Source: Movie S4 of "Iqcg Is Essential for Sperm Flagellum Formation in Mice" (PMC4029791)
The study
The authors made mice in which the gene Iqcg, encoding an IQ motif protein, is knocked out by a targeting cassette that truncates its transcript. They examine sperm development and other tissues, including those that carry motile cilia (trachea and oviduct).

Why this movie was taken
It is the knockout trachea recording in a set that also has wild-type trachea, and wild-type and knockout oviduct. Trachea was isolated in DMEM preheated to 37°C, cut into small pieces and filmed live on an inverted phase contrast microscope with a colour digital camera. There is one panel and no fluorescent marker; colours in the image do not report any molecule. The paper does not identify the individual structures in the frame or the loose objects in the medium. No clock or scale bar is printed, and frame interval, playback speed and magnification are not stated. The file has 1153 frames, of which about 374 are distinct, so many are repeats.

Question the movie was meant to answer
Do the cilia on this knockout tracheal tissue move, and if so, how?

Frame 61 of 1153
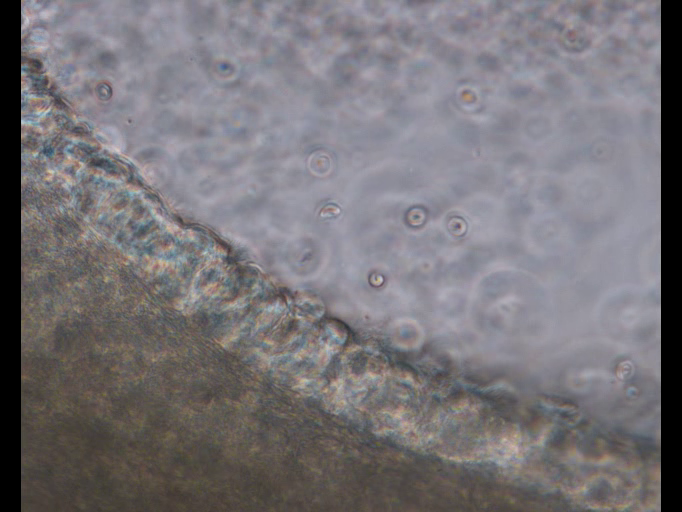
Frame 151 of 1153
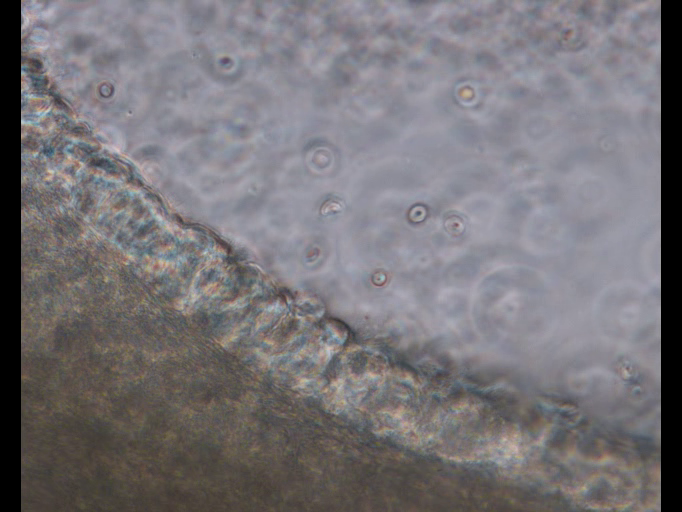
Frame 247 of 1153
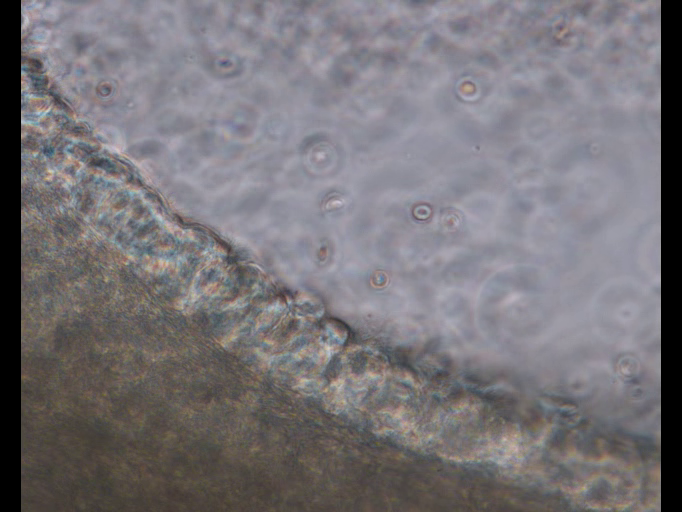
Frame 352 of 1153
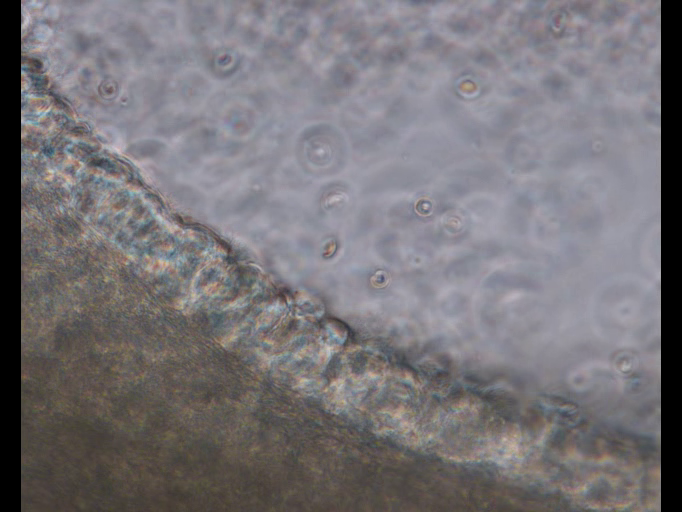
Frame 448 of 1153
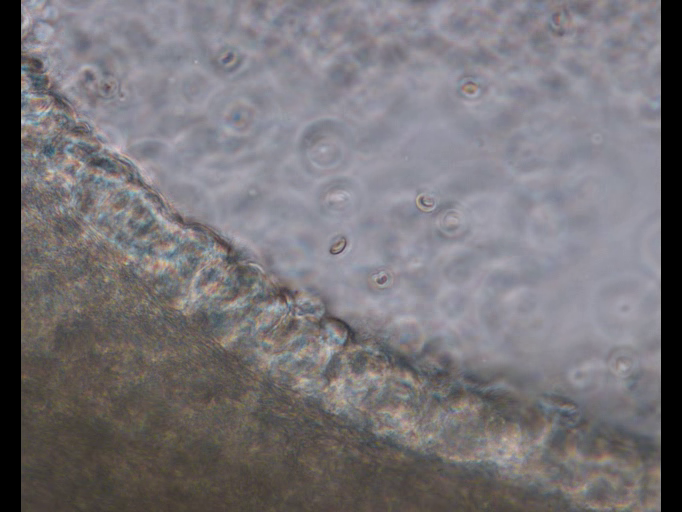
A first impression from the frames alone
A cell at the knockout lining repeats a sawtooth-like slow cycle on top of a fast shiver, without being carried away. Seen in the frames: the ring sharpens gradually to a dark-centred view, loses it quickly, and does so again about every 150 frames in nearly the same place. It also flips between clear and faint within two frames. Cells farther out show neither rhythm. The dark spot tends to slide toward the lining before the ring pales. Inference: many fast strokes may be rectified into slow rolling of a cell tethered to mucus or ciliary tips. Two alternatives are not excluded. The cell could circle in a small eddy running through depth, crossing focus once per turn. Or the slow cycle could be a sampling alias of a faster motion, since only about 374 frames are distinct. The slow-rise, fast-loss asymmetry is not expected of uniform rotation unless the cell or its attachment is asymmetric.

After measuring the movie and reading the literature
One object cycles in place beside airway lining
In the knockout trachea movie, one round object out of ten measured stays beside the airway lining and goes sharp and pale about eight times, usually sharpening slowly and paling fast; what moves it was not tested, and nothing ties it to the knockout.

What drives this object was not tested: no ciliary arrest, high-speed recording or comparable wild-type cell is available. The two tests I could run on mechanism gave no support. The dark spot's path had the same sense in only 5 of 7 cycles, no better than shifted controls, and the flicker did not correlate with the ciliary fringe, although undersampling could hide a link.

What is seen is narrower and solid. One ring-shaped object beside the knockout tracheal lining loses its sharp view eight times, at intervals of 124-180 file frames (mean 149). In 7 of 7 complete cycles recovery took longer than loss; cutting cycles at the losses favours that result, but the uncut ring score is also skewed beyond surrogates. Recovery is not one ramp: at least 3 of 5 displayed cycles pass through two bright views and a dim interval. The fast flicker is the strongest in the frame; its growth before each loss may only follow rising contrast.

Ordinary artefacts do not explain it. Encoder refreshes meet one of eight losses. The only contiguous patch with a 150-frame rhythm is at the ring, though isolated blocks elsewhere also score, one at lag 138. Nine other objects had no repeat peak near this period, but some matched the ring in skew or raw autocorrelation, so those numbers alone are not specific.

The object may turn, rock or flip, or travel a very small path through focus. The inside appears to move more than the outline, which favours turning. Two views of different size favour a depth orbit. A kymograph suggests a quick slide along the lining with slow return, but neither position tracker confirmed this. Rolling, tethering and rectified ciliary strokes therefore remain inference. Sampling alias and a queue of different cells are unlikely, not excluded.

Nothing bears on Iqcg. I found no comparable held object in three other tissue movies, and did not measure how well a cycle would be detected there. The source paper reports only rapid ciliary movement; Figures S8 and S9 were viewed.

The nearest paper opened simulates particles trapped in swirls over cilia. Real ciliary vortices and unsteady red-cell flipping are also known. What remains new is one real object, in one movie, with a repeated slow-fast cycle at a tracheal lining. High-speed, two-plane imaging of marked beads on wild-type and knockout tissue, before and after ciliary arrest, would decide the cause.

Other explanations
1) Flip of a red cell in shear (part of the turning 45%, about 10 points): known unsteady flip-flop (PMC8767062); against it, no edge-on view was seen.
2) Attached bleb or domed cell rocked on a stalk: 6%. Explains staying put; no stalk resolved.
3) Detached multiciliated cell moved by its own cilia: 4%. Fits the strong local flicker; no cilia resolved.
4) Successive different cells: 4%. In 3 losses viewed at every kept frame a faint ring remains at the same place; arrivals and departures were not seen, but continuity was not proved for all 8.
5) Alias of a faster motion: 3%. Tens of distinct samples per cycle and a period varying by about 12% would need a near-exact lock to the camera (inference). The fast flicker itself is probably aliased.
6) Codec, focus, drift or lamp: 2%. Refreshes meet 1 of 8 losses and the contiguous rhythmic patch is only at the ring.
Other: 1%.

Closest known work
Nearest: PMC12779159 (opened by passages): simulated particles temporarily or effectively trapped in swirls above ciliary clusters. Same: holding near cilia. Differs: simulated massless tracers. Left as new: one real object held at a mouse tracheal lining with a slow cycle of usually slow recovery and fast loss.
PMC8767062 (opened by passages): single red cells tumble, flip-flop or roll periodically in shear. Same: periodic turning. Differs: no cilia, cells carried by the flow.
PMC7616087 (opened by passages): Xenopus multiciliated cells act as active vortices. Differs: flow fields, no held cell.
PMC7200650 (opened by passages): coral ciliary vortices, lost when cilia are arrested; 200-500 micrometres.
PMC5510807 (opened by passages): bead transport by nasal cilia; no holding or turning in the passages read.
PMC8008965, PMC2654158, PMC3931569: abstracts only.

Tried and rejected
Consistent rotation sense: not found, 5 of 7 loops one sign. Unwrapped spot angle gave 4.5 net turns in about 8 cycles, does not support one turn per cycle, and jumps in faint phases. Fast slide with slow return: suggested by the kymograph, not confirmed by edge or core trackers. Flicker coupling to the fringe: none. Single-patch skew and AC size as specific markers: rejected, other objects reach similar values. The phase-lock script failed first and was redone. S3's strongest AC spot was two cells drifting together; S5's hits include cells drifting along and past the lining. A high autocorrelation block alone is therefore not a cycle. No synthetic cycle was injected into the control movies, so their negative result is weak.

